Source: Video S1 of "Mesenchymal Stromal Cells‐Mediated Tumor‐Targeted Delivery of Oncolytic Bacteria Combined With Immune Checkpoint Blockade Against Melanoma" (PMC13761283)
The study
The authors load human umbilical cord-derived mesenchymal stromal cells (MSCs) with VNP20009 (VNP), an attenuated Salmonella typhimurium strain, and test the loaded cells as carriers of the bacteria for treating melanoma in mice.

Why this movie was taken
It follows loaded MSCs in culture. MSCs were incubated with VNP carrying a plasmid for the red fluorescent protein DsRed (100 bacteria per cell, 1 h), treated with 50 µg/mL gentamicin for 1 h to kill bacteria outside the cells, washed, and kept in medium with serum and 10 µg/mL gentamicin, a dose chosen to hold back bacterial growth without killing. Single panel: grey is brightfield (the MSCs), red is DsRed (the bacteria). A live-cell imaging system tracked the culture for 24 h; the file has 97 frames, which would fit one every 15 min, but the interval is not stated. No clock or scale bar is visible in the frames supplied.

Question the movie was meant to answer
Where are the red bacteria relative to the MSCs, and does this change over the recording, and if so when?

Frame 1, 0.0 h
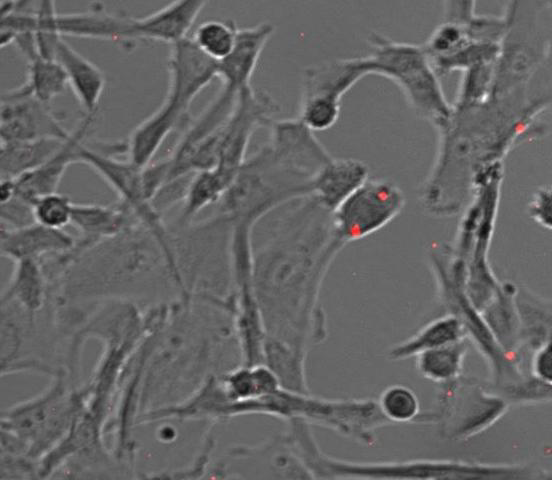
Umbilical cord MSCs are adherent, fibroblast-like cells, and here they act as hosts and possible carriers for VNP, a Salmonella weakened by deletion of purI, which makes it dependent on external purines, and msbB, which alters its lipid A. From other work, Salmonella enters non-phagocytic cells by injecting effectors that ruffle the host membrane, then usually lives in a modified vacuole; some bacteria reach the cytosol and can multiply faster there. Gentamicin crosses host membranes poorly, so the wash should leave mainly sheltered bacteria. The experiment asks whether these persist, multiply or leave, and whether the MSC survives them.

At the start, the load is low and uneven. Most MSCs are spread, with long processes and contacts with neighbours, and show no clear DsRed focus, while several are rounded, which could mean stress, division or loose attachment. One compact, partly rounded cell holds two bright foci near its margins, probably bacterial clusters, and single foci lie along the edge of a broad cell and a slender one. Fainter specks include some over cell-free substrate, perhaps residual bacteria or debris. A flat overlay cannot separate internalised from surface-bound bacteria, and DsRed, being stable, does not prove viability.

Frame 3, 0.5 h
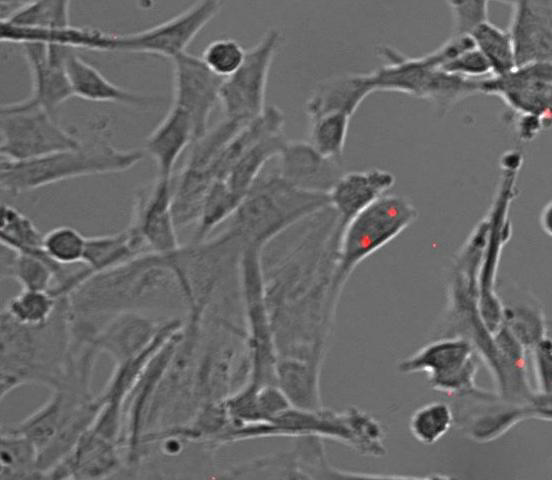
The MSCs are remodelling their adhesions quickly while the bacterial load stays much the same. The broad cell that carries a focus withdraws its thin sheet from the cell-free gap, mostly in the first quarter hour. The neighbouring slender process then separates from it and ends in a rounded tip. This probably reflects actomyosin contraction after adhesions let go. Cells without a clear focus also reshape, so bacteria need not be the cause; recovery from washing is another possibility.

The compact cell elongates into a teardrop, and its two DsRed foci keep nearly the same spacing, with the lower one now further inside the outline. The foci of the broad and slender cells also travel with their hosts. This favours bacteria held in or on the MSCs, with no visible growth or release.

I should correct the first note: several background specks stay fixed while the culture drifts, so those are probably camera artefacts rather than bacteria.

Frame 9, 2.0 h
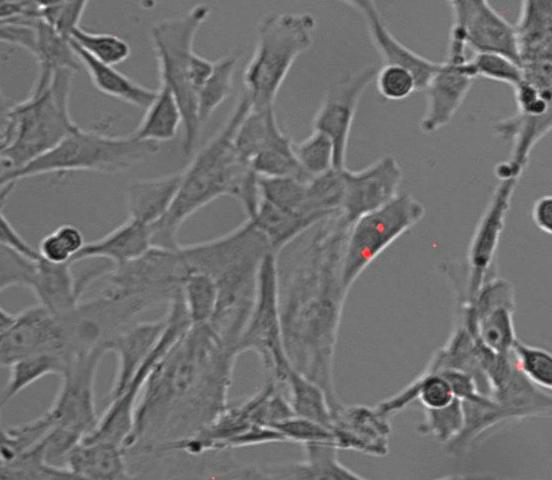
The MSCs are cycling, which answers part of the question about rounded cells. Below the star-shaped cell near the lower part of the gap, a round cell pinches into two lobes by 0.8 h, and by 1.5 to 2.0 h the products flatten back onto the substrate, as in cytokinesis followed by respreading. A second round cell, far across the culture, stays round until 1.8 h and is two-lobed at 2.0 h. The star-shaped cell rounds up by 1.0 h but keeps a long process, probably entering mitosis. None of these has a convincing DsRed focus: the small speck beside the star-shaped cell stays fixed as cells move, so it is probably an artefact.

The compact cell keeps both foci and stays attached. They draw closer together, as expected if cargo is moved within the cell, though surface-bound clusters could do this too. The broad cell, by contrast, probably loses its focus: it lies against the withdrawn cell until about 1.2 h, sits over open substrate beside the cell edge at 1.5 and 1.8 h, and is missing at 2.0 h. That suits a cluster bound to the surface better than one inside, although movement out of focus or release remain possible. The slender cell's focus persists near its starting place, now along the edge of spread neighbours, without clear growth.

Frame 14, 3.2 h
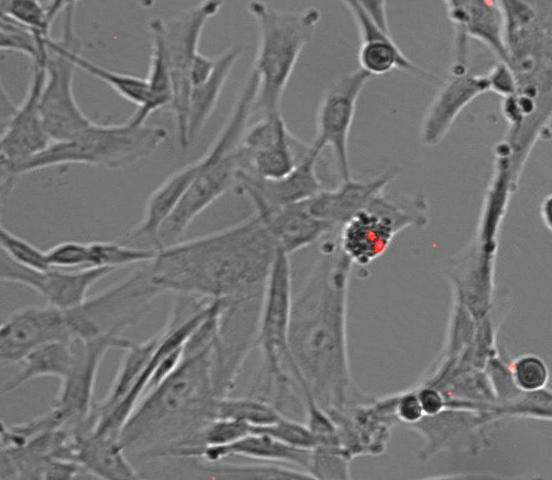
The most heavily loaded MSC in view dies abruptly. The compact cell is smooth and spread at 2.2 h, but by 2.5 h it has collapsed into a small dark mass of blebs, and it stays that way, attached to its neighbours. Shrinkage with persistent blebbing suggests apoptosis, in which caspases drive actomyosin contraction; without a membrane-integrity or caspase dye, lytic death cannot be excluded. Bacterial load is a plausible trigger, but one cell cannot establish it. Both DsRed foci crowd together in the collapse, look briefly larger, then separate again. They remain with the corpse, with no visible spread of bacteria to neighbours by 3.2 h.

Other MSCs continue dividing. The star-shaped cell, round until 2.8 h, elongates at 3.0 h and is two-lobed at 3.2 h, confirming mitosis; the far pair has flattened. In the cluster across the gap, a loaded-looking cell rounds up smoothly; its focus moves over the cell and back to its margin, so whether it is internal remains unclear.

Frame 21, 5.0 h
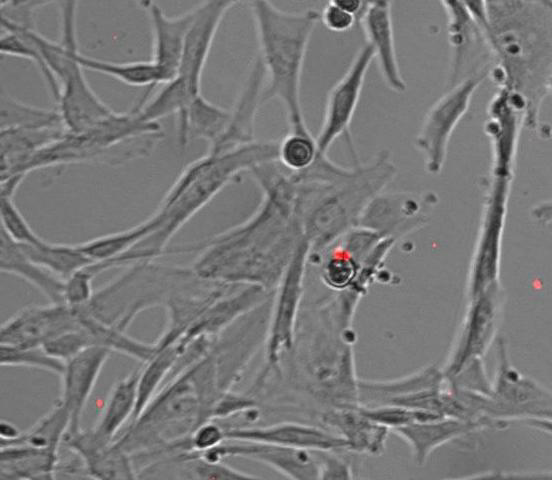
The heavily loaded MSC completes its collapse, and its bacteria end up at the edge of the corpse. It keeps blebbing through 4.5 h; by 4.8 h a smaller, smooth round body remains among scattered fragments. This fits apoptotic fragmentation, perhaps with later membrane failure. The DsRed foci move from inside the outline to its margin and sit mostly beyond it at 5.0 h, next to neighbouring cells. That could be exposure or release, but uptake by neighbours is not shown, nor is clear bacterial growth.

The rounded cell across the gap was probably not carrying its focus internally, as the earlier "loaded-looking" label implied: the two are apart by 3.5 h. A similar focus lies over bare substrate at 4.5 and 5.0 h, probably a loose cluster, and another enters from the lower edge and drifts upward.

Cells without visible foci keep cycling: the star-shaped cell's daughters flatten by 4.5 h, the round cell near the top becomes two-lobed then, and another stays round from 3.5 h, possibly in mitosis.

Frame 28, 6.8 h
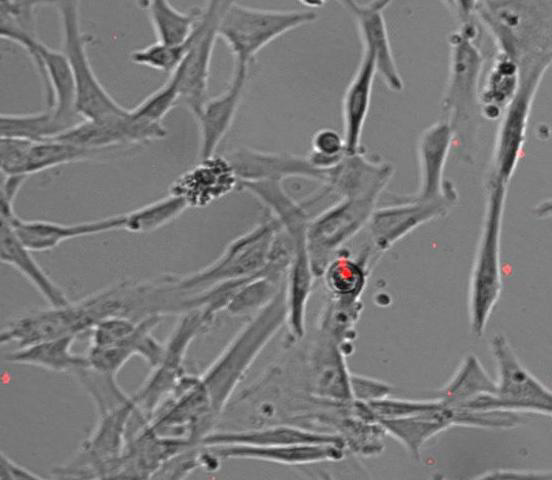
A second MSC dies, and this one carries no visible DsRed focus. The long, smooth cell bordering the gap is intact at 6.0 h, blebs along its body by 6.2 h, then contracts into a compact, granular mass by 6.8 h. The abrupt, sustained blebbing resembles the first death and probably reflects apoptosis, though lytic death remains possible. Visible load is therefore not required for death here; handling stress or bacteria too dim to detect could contribute.

The older corpse remains a round body, and its two foci repeatedly separate, stack and crowd together without clear growth. They lie back over its outline at 6.8 h, so my suggestion of release was too strong: the corpse may simply be turning or shifting. Other foci drift through cell-free areas or beside cells, as loose clusters would.

Division continues nearby: the long-rounded cell becomes two-lobed by 6.2 h, supporting mitosis, and shows no focus of its own.

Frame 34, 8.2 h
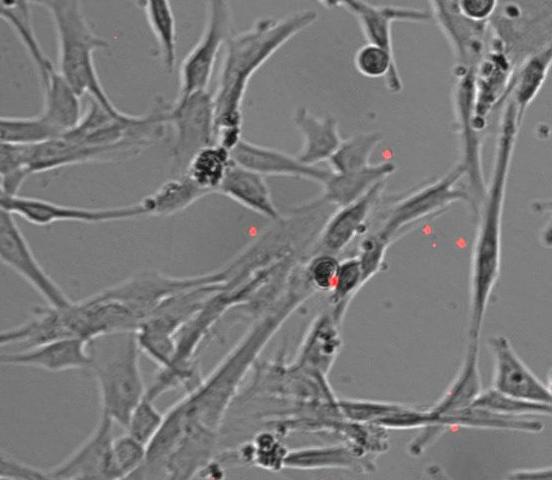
The first corpse now loses one of its two bacterial clusters. The fainter DsRed focus shifts to the rim by 7.0 h, separates by 7.2 h and drifts away, reaching the cell-free gap by 8.0 h. This revives the release I withdrew last time, for one cluster, although it may only have been stuck to the surface. The brighter focus stays over the corpse until 7.8 h, then sits between the corpse and a neighbouring cell body as the corpse shifts. Uptake is not shown. Other foci pair, separate and pass over cells, as loose clusters would, without clear growth.

A third MSC dies without a visible focus: one of the paired slender cells at the lower edge blebs by 7.8 h and is a granular clump by 8.0 h. The second corpse compacts further. Meanwhile, a dark slender cell rounds up between 7.2 and 7.5 h, possibly entering mitosis, while the round cell beside it spreads into a spiky sheet.

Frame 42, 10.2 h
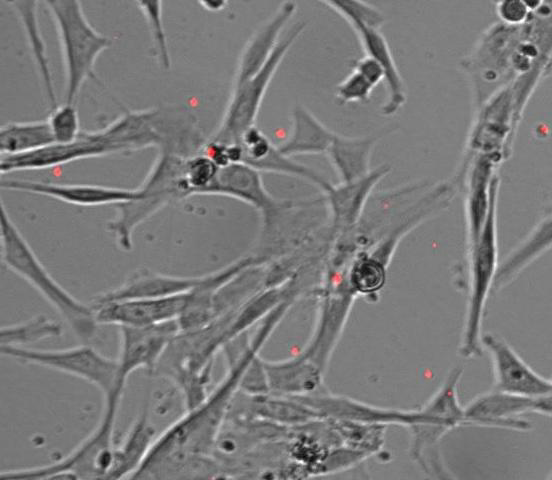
The first corpse parts from its remaining bacterial cluster. The corpse moves past it during the first hour and still touches it at 9.5 h, but by 10.0 h a clear space separates them. The DsRed focus barely moves relative to neighbouring cells and now lies over a spread MSC. Adhesion to that cell, or uptake by it, could hold the cluster there; a flat overlay cannot tell which.

Several other foci move in roughly the same direction between 9.0 and 9.5 h, crossing both cells and bare substrate. This fits passive carriage by the medium better than transport inside hosts. One lies against the second corpse at 10.2 h, so a focus touching a dead cell need not have come from it. Slightly more foci are in view, but arrivals from outside could explain this without growth.

A round MSC without a visible focus becomes two-lobed by 9.0 h, and its products begin respreading by 10.0 h, supporting continued division.

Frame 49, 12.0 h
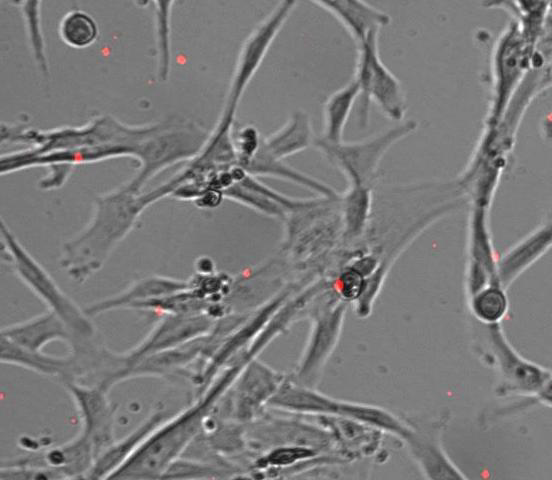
The bacterial cluster and the first corpse come back into contact, so my last note's parting was temporary. The corpse shifts toward the DsRed focus, touches it by about 11.0 h and stays against it to 12.0 h, shrinking mainly after 11.5 h. The focus looks more intense there, but dark material beneath the overlay can cause this, so it is not evidence of growth. Adhesion is as plausible as uptake by the underlying MSC. The focus beside the second corpse leaves by 10.5 h, supporting chance contact.

Another MSC, at the lower edge of the central gap, probably dies: its margin roughens by 11.8 h and a blebbed clump replaces it at 12.0 h. Two foci lie nearby, but both appear to have drifted in, so a bacterial cause is not shown.

Elsewhere, an elongated MSC near the top retracts and becomes a smooth sphere by 11.8 h, and a slender cell across the gap rounds at its lower end by 11.5 h. Both may be entering mitosis; neither shows a convincing focus.

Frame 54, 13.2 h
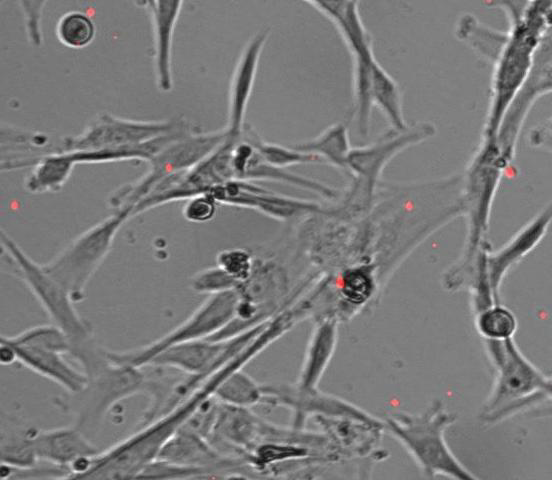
The fourth dying MSC, at the lower edge of the central gap, breaks into pieces, which supports apoptosis over simple detachment. A smaller dark fragment sits apart from its blebbed clump by 12.5 h, and from 12.8 h round bodies resembling apoptotic fragments float in the gap beside it. A DsRed focus touches the clump at 12.2 h but lies in open medium by 12.5 h. Foci elsewhere drift in much the same direction over this hour, so this contact looks like passive passage.

The cluster beside the first corpse instead holds its place, shifting only slightly around the margin, without clear growth. The corpse and the dark body beside it become one rougher mass by 13.2 h; corpse breakdown or collapse of a neighbour could explain this.

A long MSC above the gap retracts its upper process by 12.2 h, probably by adhesion release and contraction. The two recently rounded MSCs remain spherical, so their entry into mitosis is still unconfirmed.

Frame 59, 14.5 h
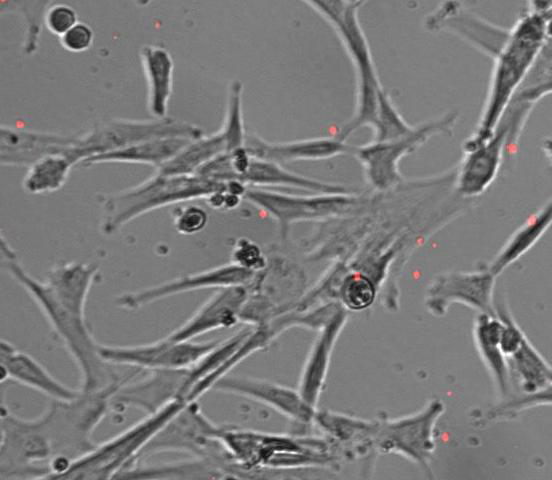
Both rounded MSCs divide, which settles the mitosis left open last time. The one across the gap is two-lobed by 13.5 h and its products begin to elongate by 14.5 h; the sphere near the top splits by 14.0 h. A DsRed focus touches the upper pair at 14.0 h but is gone by 14.2 h, so neither division shows a convincing inherited load.

The cluster beside the first corpse stretches briefly at 13.8 h, then shifts from the corpse's side to its top by 14.5 h. The corpse probably turned with bacteria stuck to it, which weakens the case for a hold by the underlying MSC. The dark neighbour emerges as a separate, lengthening cell, so I should drop my suggestion that it had collapsed.

Several MSCs break contacts: the bridge left of the gap parts by 14.0 h, and the long cell on the far side withdraws its lower end between 14.2 and 14.5 h, probably through adhesion release and contraction. Other foci keep drifting, without clear growth.

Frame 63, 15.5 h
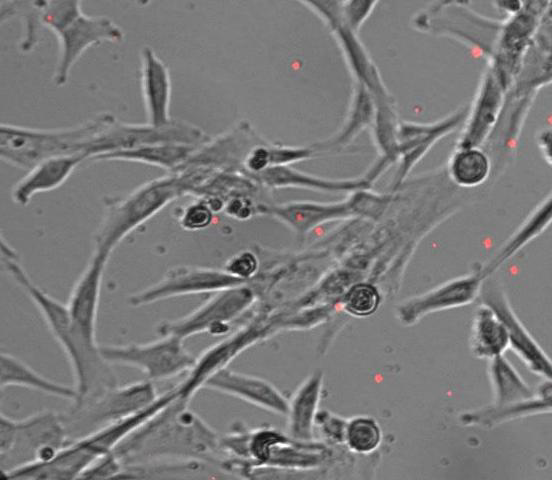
Two more MSCs without a convincing DsRed focus of their own become spherical, so the population probably still has cells entering mitosis. The spread cell at the lower edge of the central gap draws in abruptly between 14.8 and 15.0 h, leaving a thin process, and is a smooth sphere by 15.2 h. The cell at the foot of the long cell across the gap narrows, then rounds by 15.2 h. Smooth outlines without blebbing favour mitotic rounding over apoptosis, but division is not yet visible. A focus touches the lower cell at 14.8 h and is clear of it by 15.0 h.

The daughters near the top respread within about half an hour, as adhesions re-form after division.

The bacterial cluster crosses the first corpse's outline from its top and reaches the opposite margin by 15.2 h. This supports a turning corpse with bacteria attached, though movement within or beneath it could look the same. Below, a slender MSC's upper tether thins and parts by 15.5 h. Other foci drift without clear growth.

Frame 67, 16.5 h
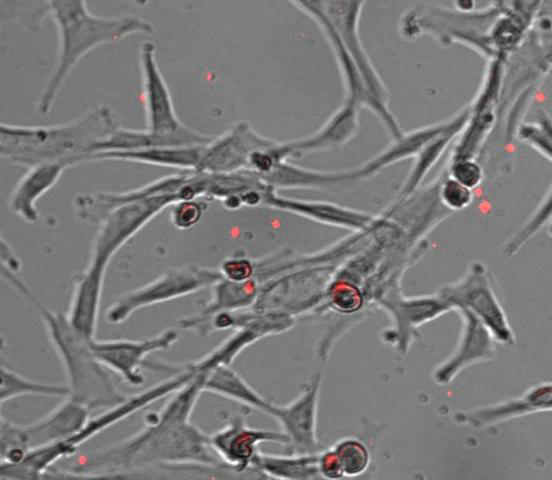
DsRed-channel signal appears over many dense cell bodies at once between 16.2 and 16.5 h. It forms crescents along the dark margins of compact corpses, a clump near the lower edge and rounded cells, with a fainter trace over a fresh daughter and a spread MSC. Bacterial regrowth or spread within hosts could eventually fill cells, but one doubling or so cannot explain so many separate cells lighting up together with no visible build-up. A shift in acquisition or display threshold, revealing dim bacteria, autofluorescence or bleed-through, seems likelier; persistence and growth in later frames would favour bacteria.

The rounded MSC at the foot of the long cell pinches by 16.2 h and is two daughters by 16.5 h, confirming mitosis. A focus touches the pair, then lies clear, so inheritance is not shown. The other recent sphere has not visibly divided. The cluster beside the first corpse is clear of it by 15.8 h, so its attachment was loose or temporary. Other free foci keep drifting without obvious enlargement.

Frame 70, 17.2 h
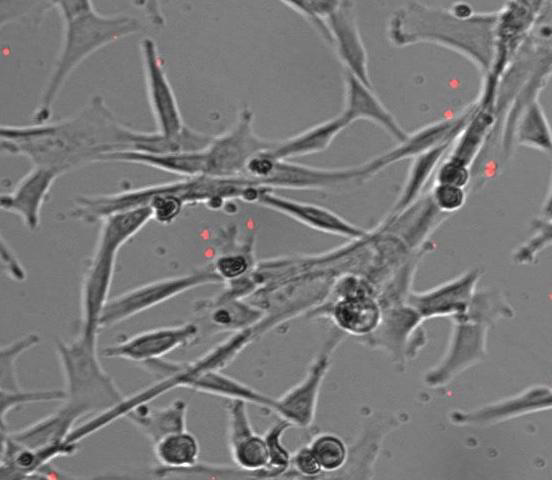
The DsRed signal over many dense cell bodies is gone by 16.8 h, so it was almost certainly not bacteria filling their hosts. DsRed is a stable protein, and degradation or bacterial exit could hardly clear so many separate cells within one frame while the small foci persist. This supports the brief acquisition or display shift suggested last time.

Two MSCs near the lower edge become smooth spheres, one by 17.0 h and the broad spread cell by 17.2 h, each keeping a process; both may be entering mitosis, and neither shows a focus.

The first corpse, the remnant of the early loaded MSC, breaks its long quiet state. A second dark, rounded body appears against it over the large MSC at 16.8 h, the corpse becomes irregular by 17.0 h, and the pair is swollen, clear and vesicular by 17.2 h. This could be late rupture of a cell already dead; a neighbour dying on it or taking it up could look similar. No DsRed focus comes out of it.

At the gap's lower edge, ruffled protrusions spread from beside a dark, compact body. A focus touches that body at 17.0 h but is clear by 17.2 h, again consistent with drifting contact, without evident growth.

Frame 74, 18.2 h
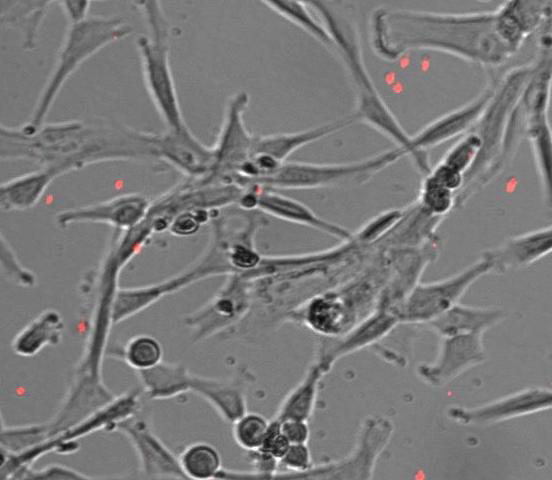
The MSC network comes under contraction as cycling continues. The long process crossing the lower gap lets go of the large MSC by 17.5 h and recoils quickly, then shortens more slowly, as expected when actomyosin tension outlasts adhesion. A forked protrusion then spreads into the vacated space from a nearby cell.

A sphere near the lower edge becomes two-lobed by 17.8 h and stays so, probably completing mitosis. The spindle-shaped cell near the released process is a smooth sphere by 17.8 h and may be entering it. Neither has a convincing DsRed focus. The two daughters across the gap stay dark and rounded two hours after their division, although other pairs in this culture respread within about an hour.

The swollen first corpse over the large MSC shrinks into a granular mass, as expected of late breakdown. On the near side of the gap, a spread cell without a visible focus collapses into a rough body between 18.0 and 18.2 h, perhaps also dying.

A focus near the dark body with ruffled protrusions touches it at 18.0 h but is gone by 18.2 h. Four foci now gather over bare substrate; drift explains this better than growth.

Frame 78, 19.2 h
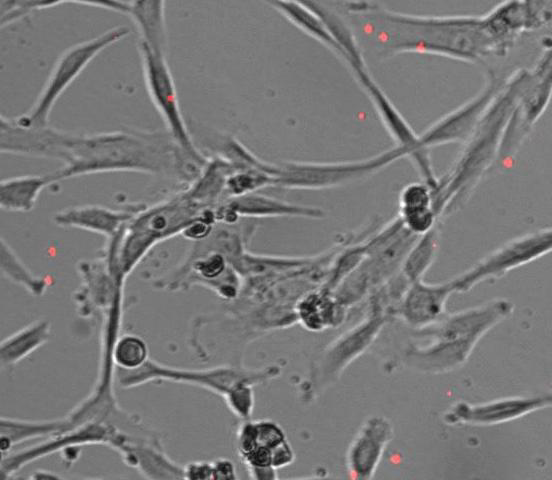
The MSC network keeps letting go and contracting, while at least one cell that looked doomed recovers. The thin bridge between the central cells and the tall cell across the gap parts by 18.5 h and recoils to a short stub by 18.8 h, when a neighbouring spindle also pulls its tip off the large MSC. Near the lower edge, the spindle-shaped cell loses its upper attachment and collapses into the neighbouring clump by 19.2 h. The cell to its side draws in suddenly to a short oval. Actomyosin tension probably outlasts weakening adhesions here.

The rough body on the near side of the gap becomes a smooth spindle by 19.0 h, so my suggestion that it was dying was probably wrong. The large sphere at the lower edge widens at 19.0 h, then turns granular and lumpy at 19.2 h; blebbing division or death could explain this. The other sphere remains undivided. The daughters across the gap share one oval outline at 18.5 to 18.8 h and are two-lobed again at 19.2 h, as when one lies over the other or their separation is incomplete.

The four gathered foci drift to and over the broad MSC, and visible foci drop in number at 19.0 h, then recover. Carriage through the field or focal plane explains this better than uptake or growth.

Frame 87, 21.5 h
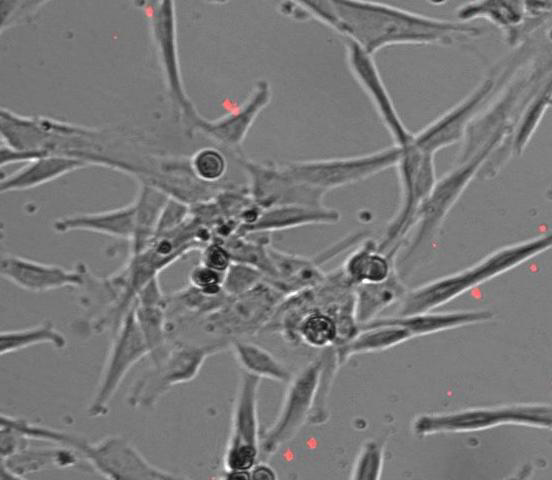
The central MSCs draw into a tighter cluster, probably as actomyosin tension outlasts weakening adhesions. The long process linking them to the lower cells lets go by 20.2 h. Two dark bodies meet in the cluster, and the distance between the granular first corpse and the rounded pair from the 16.2 h division roughly halves. Neighbours may be pulling attached bodies along; engulfment is not shown. That pair, alternately two-lobed and single in outline, has still not respread five hours after dividing, so its separation or re-adhesion is slow.

The lumpy remains of the large sphere slip out of view at the lower edge by about 20 h, leaving death or blebbing division open. The clump beside it has a process standing out from it by 20.5 h that lengthens afterwards, so at least one cell there is probably alive.

The sphere beside the long process shrinks and darkens, shows two overlapping rounded bodies at 19.8 h and is a smooth oval by 21.0 h; its presumed mitosis stays unconfirmed. The tall slender cell bulges by 20.8 h and is spherical by 21.0 h, probably entering mitosis; the focus over it at 19.2 h had already moved off.

A branched cell extends a new arm into open substrate. Two foci pass near it at 21.0 h, and an elongated DsRed cluster touches it at 21.5 h; aggregation of drifting bacteria explains this better than growth.

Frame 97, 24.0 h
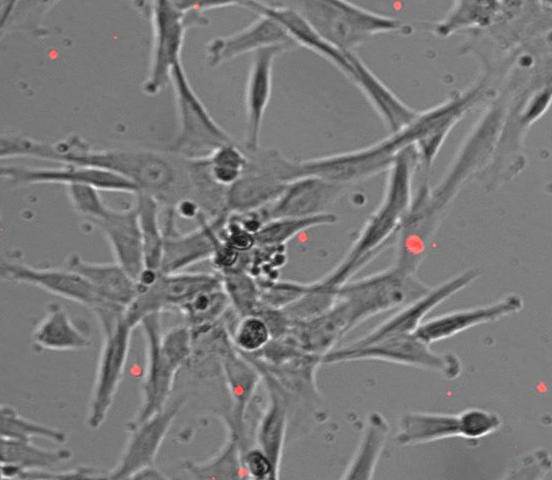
The MSC population ends the recording still dividing and still losing cells. The sphere near the top of the central cluster becomes two-lobed by 22.2 h, stays so past 23.5 h and begins to flatten by 24.0 h, supporting mitosis. Across the cluster, the rounded product of the 16.2 h division elongates from 22.0 h and spreads into a long spindle by 23.2 h. It therefore survived, but took almost six hours to regain its adhesions; whether one or two cells emerge is unclear. The granular first corpse beside it stays round after shedding blebs near 22.8 h. Small round bodies appear beside the cluster by 24.0 h, probably apoptotic fragments. A long MSC shortens by 22.8 h, and its body is round by 24.0 h.

The largest DsRed cluster enters already large at 22.2 h, drifts inward and lies over a spread MSC at 24.0 h, without enlarging. Smaller foci move similarly, favouring aggregation and carriage over growth in place. After the early loaded cell's death, this field shows no convincing filling of MSCs, though dim intracellular bacteria remain possible.

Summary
Umbilical cord MSCs crawl, pull on one another through adhesions, divide and die here, while bacterial clusters touch only a few of them visibly. At 0 h the clearest load was two DsRed foci in or on one compact MSC. The foci travelled with that cell until it collapsed into blebs by 2.5 h, probably by apoptosis. They stayed with the corpse until one drifted off at 7.2 h. The other stayed near it, with a temporary parting around 10.0 h, and was clear by 15.8 h. The corpse, by then without a visible focus, swelled at 17.0 to 17.2 h and became a granular mass that lasted to the end.

MSCs without visible foci also died, from about 6.2 h and 7.8 h. Many others kept cycling: one star-shaped cell rounded by 1.0 h and was two-lobed at 3.2 h, and further divisions followed to 24 h. Most daughters respread soon, but the product of a 16.2 h division stayed round for almost six hours before spreading. From 14 h several contacts let go, and by 21.5 h the central cells had contracted into a tighter cluster. Most later foci drifted over cells and bare substrate. A DsRed-channel signal over many cell bodies, seen only at 16.5 h, was probably an acquisition or display shift.

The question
The movie answers this partly. Early, the clearest foci lie in or on MSCs and move with them, most convincingly in the compact cell (0 to 2.2 h). Two other early foci prove looser: the broad cell's lies over substrate by 1.5 h, and the slender cell's is off a rounded neighbour by 3.5 h. The compact cell's association changes at its death: foci lie inside the collapsed outline at 2.5 h, mostly beyond it at 5.0 h, and leave at 7.2 and 15.8 h. Drifting foci become more common, from about three or four foci in view over the first 6 h to about nine from 10 h on, while the typical focus gets no larger or brighter. They usually pass cells without staying (9.0 to 9.5, 14.0 to 14.2, 17.0 to 17.2 h). No MSC convincingly fills with bacteria by 24.0 h. A flat overlay cannot separate internal from attached bacteria, dim bacteria may be missed, and only a few carriers are followed.

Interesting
First, the most heavily loaded MSC died within about 2.5 h. Load may trigger death and limit how long a carrier lasts. Confidence is low: it is one cell, unloaded-looking cells died too, and Salmonella-exposed human adipose MSCs showed no visible apoptosis at 2 h and an anti-apoptotic response (PMC10055666). Tracking many cells by initial load, with caspase and membrane-integrity dyes and mock-treated controls, would test this.

Second, bacterial clusters drift through the medium despite gentamicin, their number in view rises, and a large one enters at 22.2 h. They could be bacteria shed from carriers, survivors of the wash, or dead aggregates. I am fairly sure the clusters are free, but unsure of their source or viability. Gentamicin can also slowly enter host cells (PMC5732358), so the lack of intracellular growth may partly reflect the drug. Plating medium and lysed cells over time, with a viability reporter, a cell-free control and varied gentamicin exposure, would separate these.

Third, dead bodies gather as the central MSCs contract: two meet in the cluster by 21.5 h. Neighbours might be pulling or clearing them, perhaps taking up attached bacteria; many mesenchymal tissue cells can digest nearby apoptotic corpses (PMC11390485). Confidence is low, since engulfment was never visible. Confocal imaging with labelled membranes and an acid-sensitive corpse dye, with and without a myosin inhibitor, would help.

